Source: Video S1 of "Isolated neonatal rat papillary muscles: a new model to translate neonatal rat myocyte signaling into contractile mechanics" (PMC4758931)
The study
The authors dissect papillary muscles from the right ventricle of 3-day-old Sprague-Dawley rat pups, mount them in a small intact muscle test system, and test their mechanical behaviour under electrical pacing, stretch and a beta-adrenergic agonist.

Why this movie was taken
It shows one mounted muscle at the end of the set-up, before the experiments. Suture loops tie the narrow chordae tendineae (valvular) end to the force transducer arm (left) and the wide muscular end to the motor adapter arm (right), in a 600 µl bath of culture medium. Field stimulation uses 5 ms bipolar pulses; at this stage muscles are paced at 1 Hz for about 30 min, but the exact rate and voltage in the movie are not stated. No drug treatment is mentioned for this movie. It is a colour view through a stereo-zoom microscope, single panel, with no fluorescent marker. Magnification differs between the first and last frames. Frame interval and scale are not given.

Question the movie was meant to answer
Does the mounted muscle move under electrical pacing, and if so, where, how regularly and by how much?

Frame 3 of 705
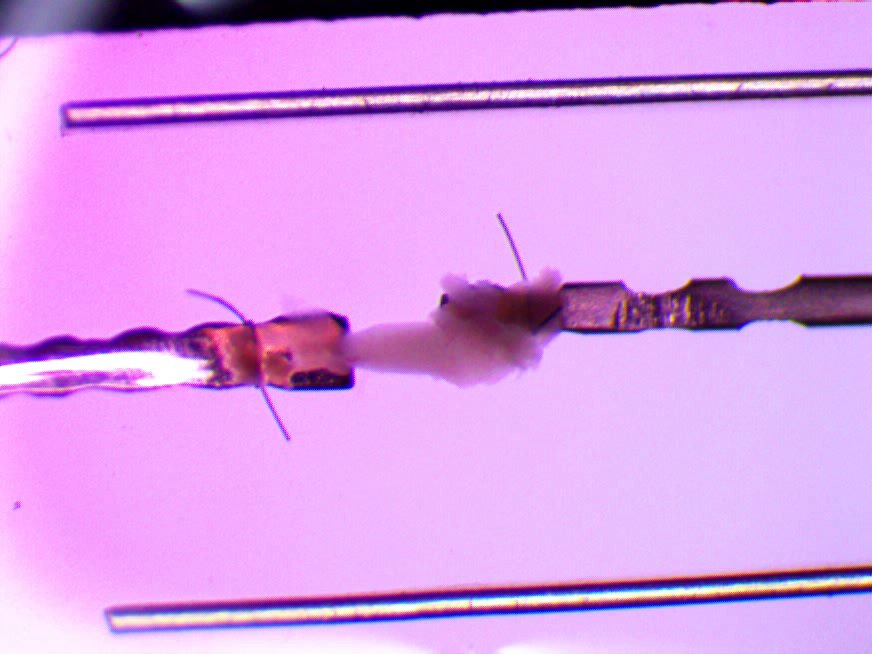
This papillary muscle, from the right ventricle of a 3-day-old rat, is a small bundle of cardiomyocytes that in the heart pulls on the tricuspid valve through the chordae tendineae. Here it bridges two arms: its narrow chordal end is tied to the force transducer, and it widens toward the muscular end tied to the motor arm. The ragged tissue around that knot is probably cut or crushed ventricular wall, which may contribute little force.

The two parallel rods flanking the muscle are evidently the field electrodes. Each pulse should depolarise the myocytes, and gap junctions help synchronise them. Calcium entering through L-type channels then lets myosin pull on actin. In other work, neonatal rat myocytes have few T-tubules and an immature sarcoplasmic reticulum, so they depend more than adult cells on calcium crossing the surface membrane. With both ends held, contraction should appear mainly as force, and any visible motion as internal shortening against compliant tissue and ties.

The muscle now spans the gap without obvious sagging, so its slack seems to be taken up, although its tension cannot be read from the image. One frame cannot show whether it is relaxed or mid-twitch; the test is whether the tissue between the ties moves repeatedly and returns to the same shape.

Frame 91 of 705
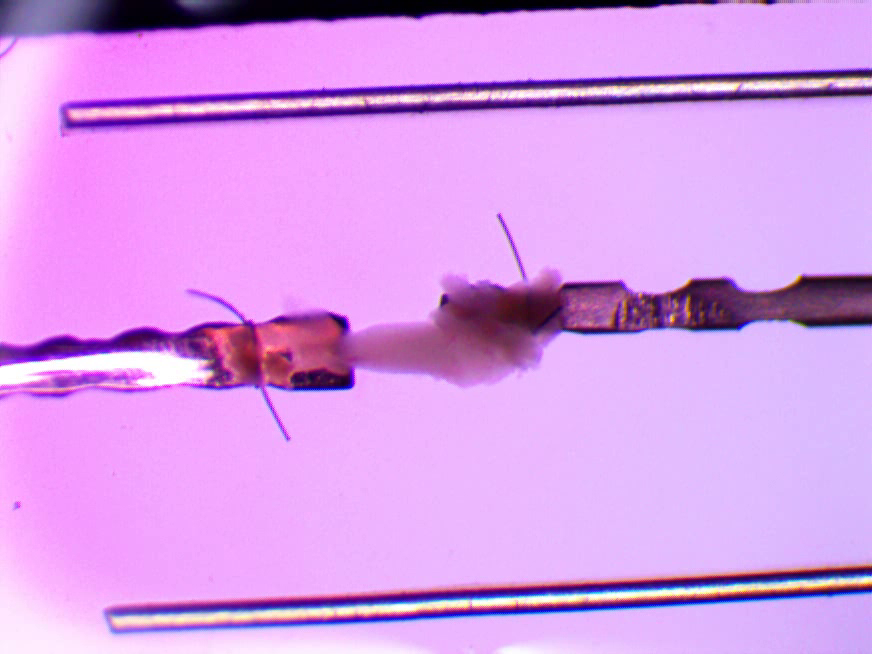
The papillary muscle is beating. It twitches about 13 times in this interval, once every 6.7 frames or so, and returns each time to the same resting form. Each contraction draws the chordal side of the belly away from the transducer and the frayed tissue beside the muscular-end knot toward it, each by about 2% of the gap between the arms. The myocytes between therefore shorten, by roughly 5%, while the middle of the belly hardly moves lengthwise. At the same moment the tissue next to the transducer narrows by about a tenth, the belly thickens by a few percent and its free edge swings outward.

Both arms stay still, so this is internal shortening: the fibres probably pull on compliant chordal tissue at one end and poorly anchored wall tissue at the other. Full return between beats fits calcium being cleared and crossbridges detaching, and argues against contracture or slipping ties.

Such an even cadence fits captured pacing, but no stimulus is visible and spontaneous beating can also be regular. If the set-up rate of 1 Hz applied, one beat would last one second, but the frame interval is unknown.

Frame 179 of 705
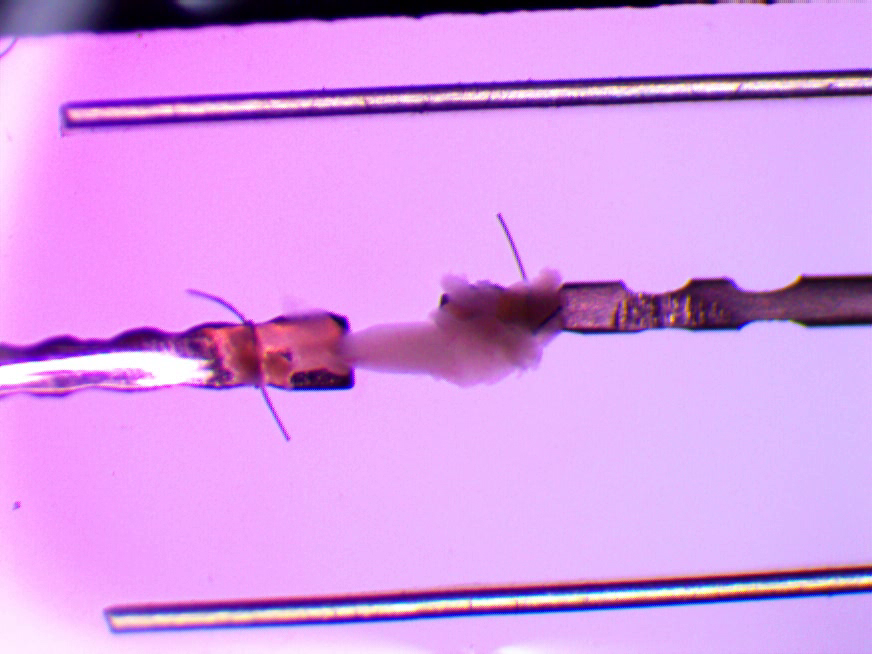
The papillary muscle goes on beating at the same cadence, about 13 more twitches at close to 6.7 frames apart. Every contraction has the same pattern: the chordal side of the belly and the frayed muscular-end tissue approach each other, the neck beside the transducer thins and the belly's free edge swings outward. A fixed pattern in all beats is what coupled myocytes activated together would give, whereas separate foci firing independently would make the shape of the twitch vary.

The largest excursions match those of the previous interval, so there is no sign of fatigue or of contraction building up. Smaller ones occur when a view catches the rise or fall of a brief twitch, and need not be weaker beats. Between beats the resting outline is unchanged, so there is no contracture, slippage or slow lengthening. Passive tension could still be relaxing at this fixed length, which only the transducer would show. The regularity makes capture by the pacing likely, without proving it.

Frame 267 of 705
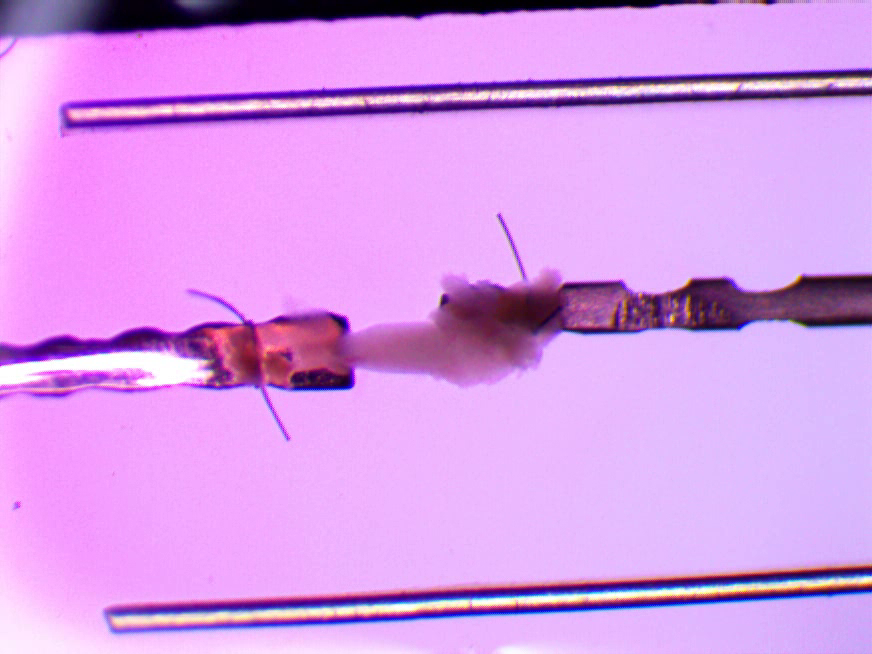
The papillary muscle keeps beating, again about 13 times in this interval and at the same spacing. The muscle shortens as one unit: its chordal side and the frayed tissue beside the muscular-end knot move toward each other in the same view, and both return together. No local bulge or writhing appears out of step with the beat, so damaged myocytes near the knots are not visibly contracting on their own. Small calcium waves within single cells would be invisible at this magnification.

The frayed tissue takes part in every beat, and is pulled toward the transducer. It may contain living, coupled myocytes, or it may be passive wall tissue dragged by the belly; its movement alone cannot tell these apart. Resting form and the fullest excursions are unchanged, which supports stable activation and full relaxation rather than progressive calcium overload.

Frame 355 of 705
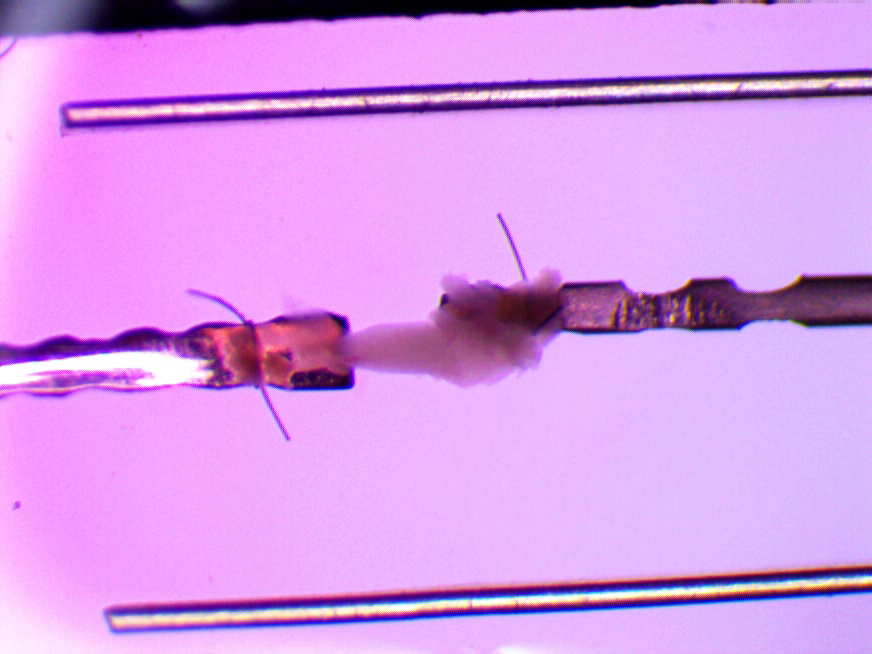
The papillary muscle still beats at close to one twitch per 6.7 frames, about 13 in this interval. One expected beat was not caught, probably because the twitch is brief enough to fall between the views examined, so it is not good evidence for a dropped beat; the later beats keep to the same schedule.

Because muscle volume stays nearly constant, a segment that shortens must thicken, and the belly does so by about 2–3% as its two ends approach each other. The neck beside the transducer does the opposite, thinning by about a tenth, as tissue stretched by the contracting belly would. The muscle is therefore held at a fixed overall length while part of it shortens and part of it is lengthened. The resting form returns after each beat, still without contracture or slippage.

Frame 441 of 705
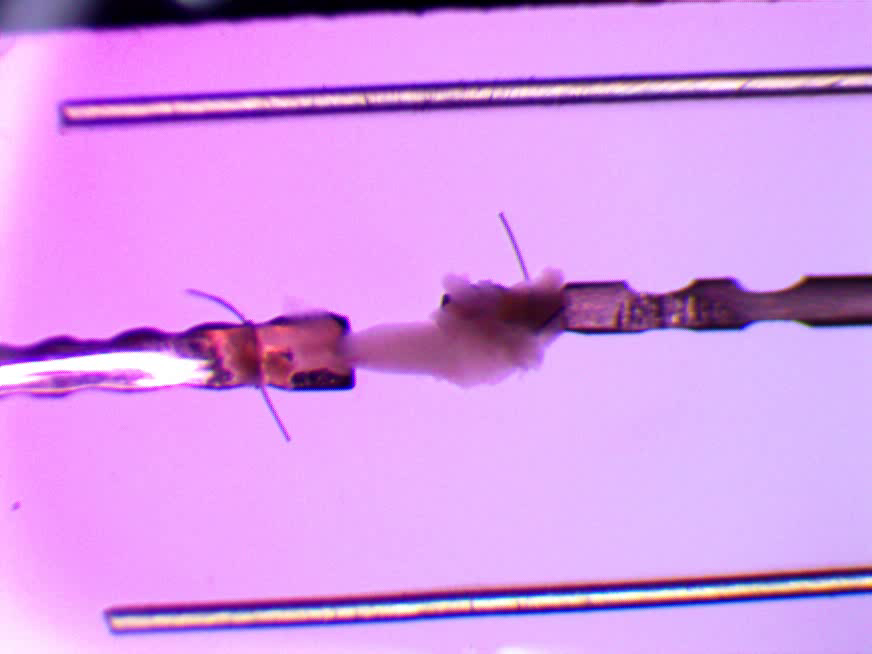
The papillary muscle keeps its rhythm, with about 13 more twitches of the same form and full size. Over the whole movie so far it has beaten at one twitch per 6.7 frames with no visible change in cadence, maximum excursion or resting shape. Such steadiness fits a muscle following a regular stimulus and relaxing fully between beats. It does not exclude a regular spontaneous rhythm, because no pulse is marked.

At the last moment the muscular-end knot sits very slightly farther from the transducer, but the electrodes and loose suture ends spread in the same proportion, less than 1%. This is the start of a change in magnification rather than lengthening of the muscle or a motor-imposed stretch.

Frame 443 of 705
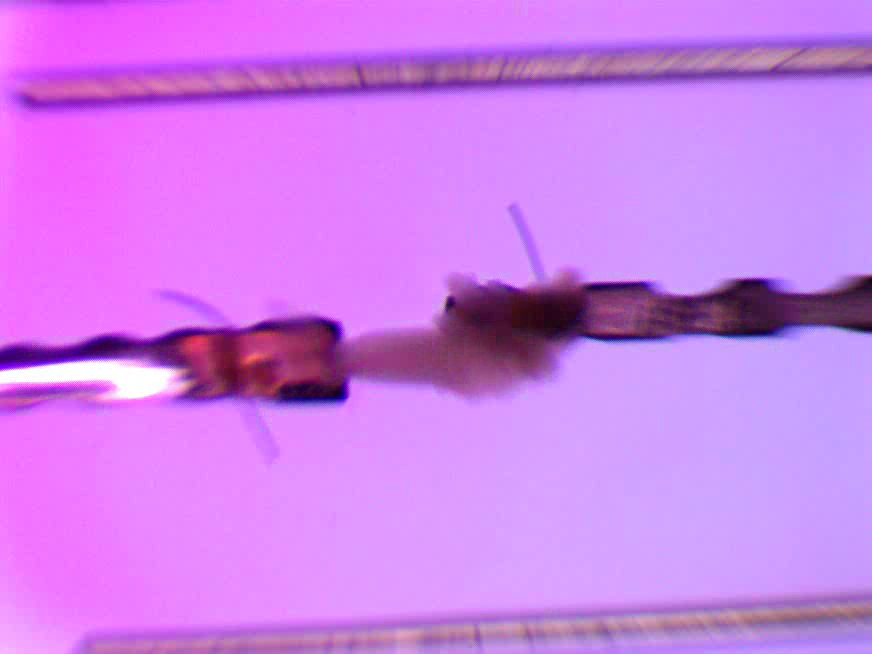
The papillary muscle cannot be tested for a beat in this short interval, because the view is blurred while the microscope zooms in. Its two ties move apart, but the electrodes, the loose suture ends and the notches on the motor arm spread in the same proportion, about a tenth. This supports the reading that the slight shift of the muscular-end knot was not lengthening of the muscle. A real stretch by the motor would have increased the distance between the ties without also spreading the electrodes, and would probably have narrowed the belly. Instead the belly enlarges with its surroundings and keeps its taper toward the chordal end.

The interval is also shorter than the beat spacing seen before, so the lack of a visible twitch says nothing about whether the muscle is still beating.

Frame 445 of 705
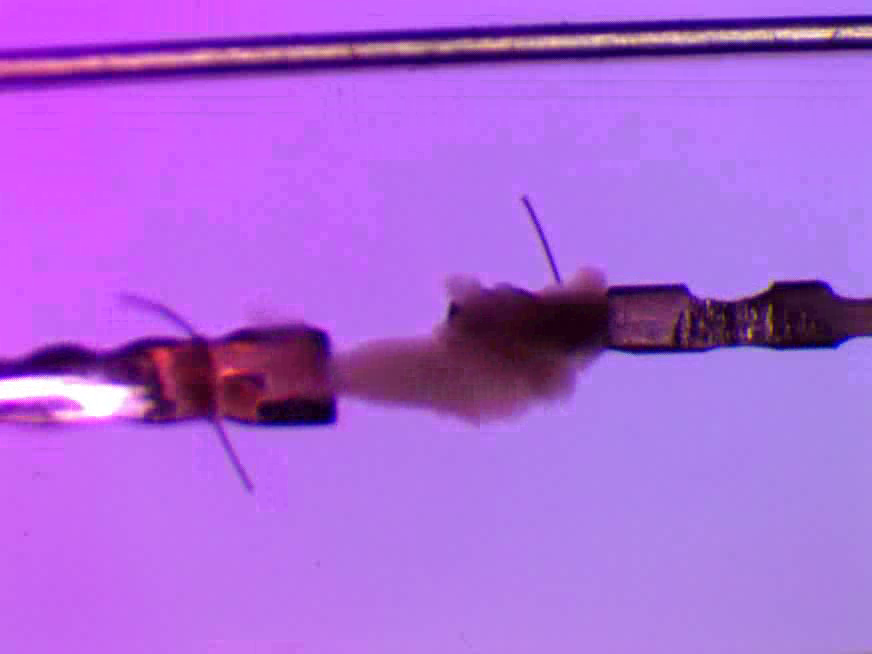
The papillary muscle is probably contracted at the end of this interval, although the zoom makes the contraction itself hard to follow. The arms, suture ends and muscle all spread by about 15%, so most of the apparent enlargement is the microscope and not a stretch by the motor. The belly looks fuller than this enlargement alone need explain, and the frayed tissue beside the muscular-end knot lies close to the belly, as in the earlier twitches. Blur and darkening keep this from being certain.

The muscle's form is clearer: a taper toward the chordal end and a lobed belly bulging beside the muscular-end knot. That bulge is off the line between the ties, so some of its fibres may carry less load than those running straight between the arms. Its movement in earlier beats shows that it is mechanically joined to the contracting belly.

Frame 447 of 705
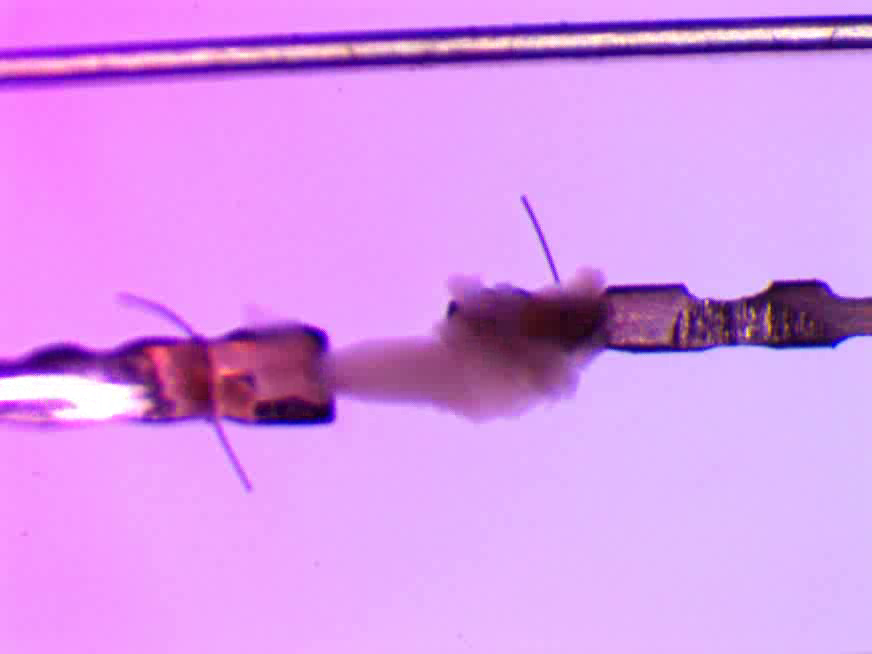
The papillary muscle relaxes. The frayed tissue beside the muscular-end knot moves back away from the transducer relative to the motor arm, and the belly's free edge draws in closer to the line between the ties. That is the reverse of the contraction pattern seen before the zoom. The separation of the ties is essentially unchanged, so the zoom has settled and this movement is within the muscle. It takes no more than two frames, as expected of a brief twitch whose calcium is cleared quickly.

The muscle looks paler, but the bath and both arms brighten with it, so this is a change in exposure rather than in the tissue. Brightening can erode a soft edge, which makes the inward draw of the free edge weak evidence by itself; the return of the frayed tissue supports relaxation better.

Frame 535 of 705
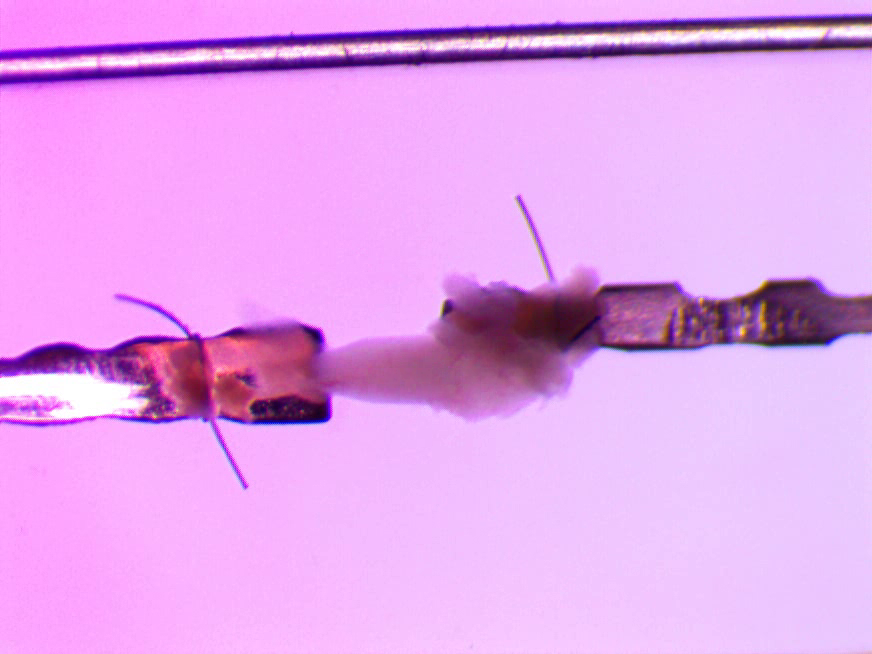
The papillary muscle beats clearly in this sharper view, about 22 times at close to one twitch per 4 frames. In each, the chordal side of the belly recedes from the transducer and the neck there thins, while the frayed lobes beside the muscular-end knot are pulled toward the belly. Early in the interval the whole view shifts, but both arms and the sutures share that movement; the twitch is the part they do not share.

The contractions seem to grow and then fade toward the end. This waxing and waning is too smooth to suggest failing beats: the spacing of the views nearly divides the beat period, so each successive beat is seen at a slightly different phase, from flank to peak to flank.

The spacing is shorter than the 6.7 frames before the zoom. The pacing may have been raised, or the camera's frame timing may have changed with the new exposure; without a clock these cannot be separated.

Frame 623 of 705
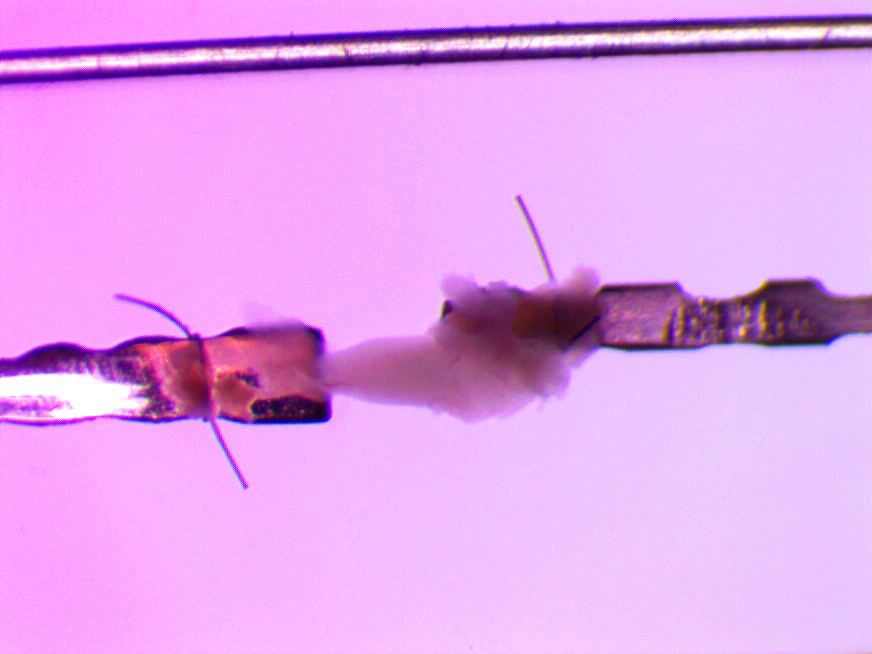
The papillary muscle contracts and relaxes about 22 times here, still at close to one twitch per 4 frames. The belly shortens from both ends: its chordal side moves toward the muscular-end knot, thinning the neck beside the transducer by about a tenth, while the frayed lobes at the muscular end move the opposite way, toward the transducer. Each end travels about 2% of the gap between the arms, so the tissue between them shortens by about 5%. The belly widens by 2–4% and its free edge swings outward. The arms, electrode and suture ends stay put, so this is neither a motor stretch nor a view shift.

Probably the belly's myocytes shorten together and stretch compliant tissue in series at both ends, so force rises with little overall length change. The return to a broad taper after every beat fits calcium removal and crossbridge detachment. The excursions wax, wane and wax again as the views slip along the beat, and the fullest ones are equal in size. The rhythm is regular, but without a stimulus mark, paced beats cannot be separated from spontaneous ones.

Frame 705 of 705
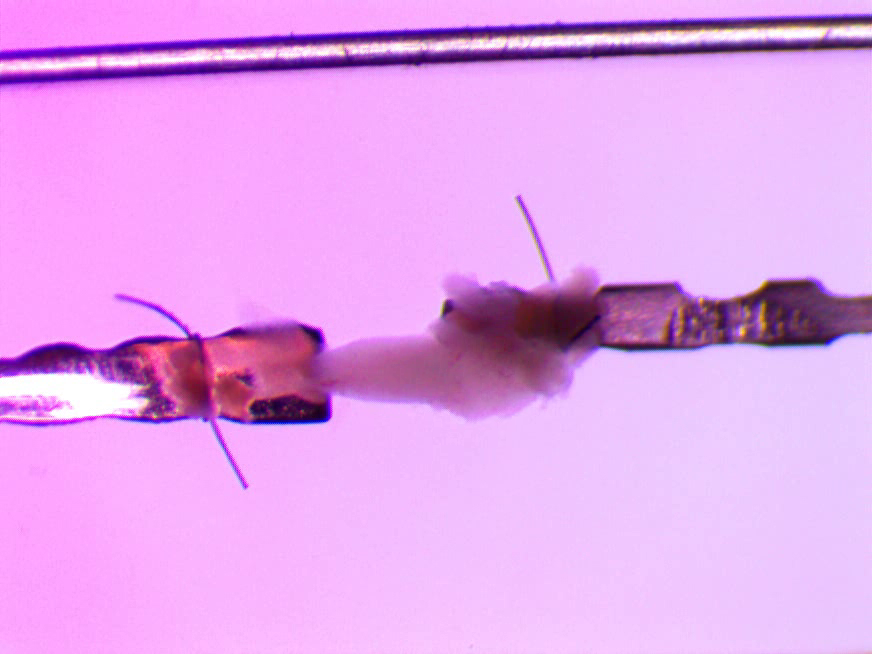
The papillary muscle relaxes from its contracted form and then beats about 20 more times at the same cadence, ending relaxed. In every beat the neck beside the transducer thins, the belly thickens and the frayed lobes are drawn toward the transducer; both arms, the electrode and the sutures stay still. The twitch therefore remains an internal shortening of the belly against compliant ends.

Contractions that look weaker lie on the edges of a smooth swell in apparent size, which repeats about every 54 frames. This is what equal beats seen at slowly changing phase would give. Beat-to-beat alternans would instead make neighbouring beats differ, and they do not. The fullest contractions are as large as in the previous interval, and the resting shape is recovered each time, which argues against fatigue and contracture.

The muscle is therefore alive, regularly active and fully relaxing between beats. Regular beating is what captured pacing should produce, but capture itself cannot be shown without a stimulus mark, nor can force be read without the transducer record.

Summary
This neonatal papillary muscle is a bundle of coupled cardiomyocytes, tied by its chordal end to the force transducer and by its muscular end to the motor arm. When the myocytes depolarise, calcium entry should let crossbridges pull. With both ends held, this should produce mostly force and slight internal shortening.

Times are frame numbers, since no interval is given. The muscle beats throughout. From about frame 7 to 441 it twitches once every 6.7 frames, roughly 65 times, with steady maximum excursion and an unchanged resting form. Between frames 441 and 447 the microscope zooms in by about 30%, spreading muscle and surroundings together. From about frame 445 to 705 the muscle twitches roughly once every 4 frames. In each beat the chordal side of the belly moves away from the transducer and the frayed muscular-end lobes move toward it, while the neck beside the transducer thins and the belly thickens. It then relaxes fully. Calcium and force are not visible.

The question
Yes, the mounted muscle moves, and regularly. The motion is inside the muscle: each end of the contracting part travels about 2% of the gap between the arms, the tissue between shortens by roughly 5%, and the neck narrows by about a tenth. The arms, electrode and sutures stay still. Maximum excursion is steady, with no contracture or slippage.

The rate in beats per second is unknown. These spacings come from every second frame and assume the simplest rhythm; the later one fits 3.86 or 4.16 frames equally well. If the first part were paced at 1 Hz, it would run at about 6.7 frames per second. Regularity fits capture, but no stimulus mark shows that each contraction follows a pulse.

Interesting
1. The chordal neck thins as the belly shortens, in every fully caught beat. The neck may be compliant tendon, or weak or injured muscle, stretched in series; sarcomeres in the belly would then shorten even though the ends are fixed. I am sure of the motion, unsure of the cause. Tracking sarcomere length along the muscle during force recording, then staining for collagen and myocytes, would test this.

2. The frayed lobes beside the muscular-end knot move toward the transducer in each beat, as far as the chordal side moves the other way. They may be living muscle, or passive wall tissue dragged by the belly because the tie anchors them poorly. Either way the muscular end is not rigidly held, so the contraction is less isometric than fixed arms suggest. Confidence is high for the motion, low for its source. Calcium imaging with a viability dye would show which fibres are active.

3. The beat spacing falls from 6.7 to about 4 frames across the zoom. Either the pacing was raised, or the camera's frame timing changed with the new exposure; the movie cannot separate them. Video with a clock and a stimulus mark would decide.

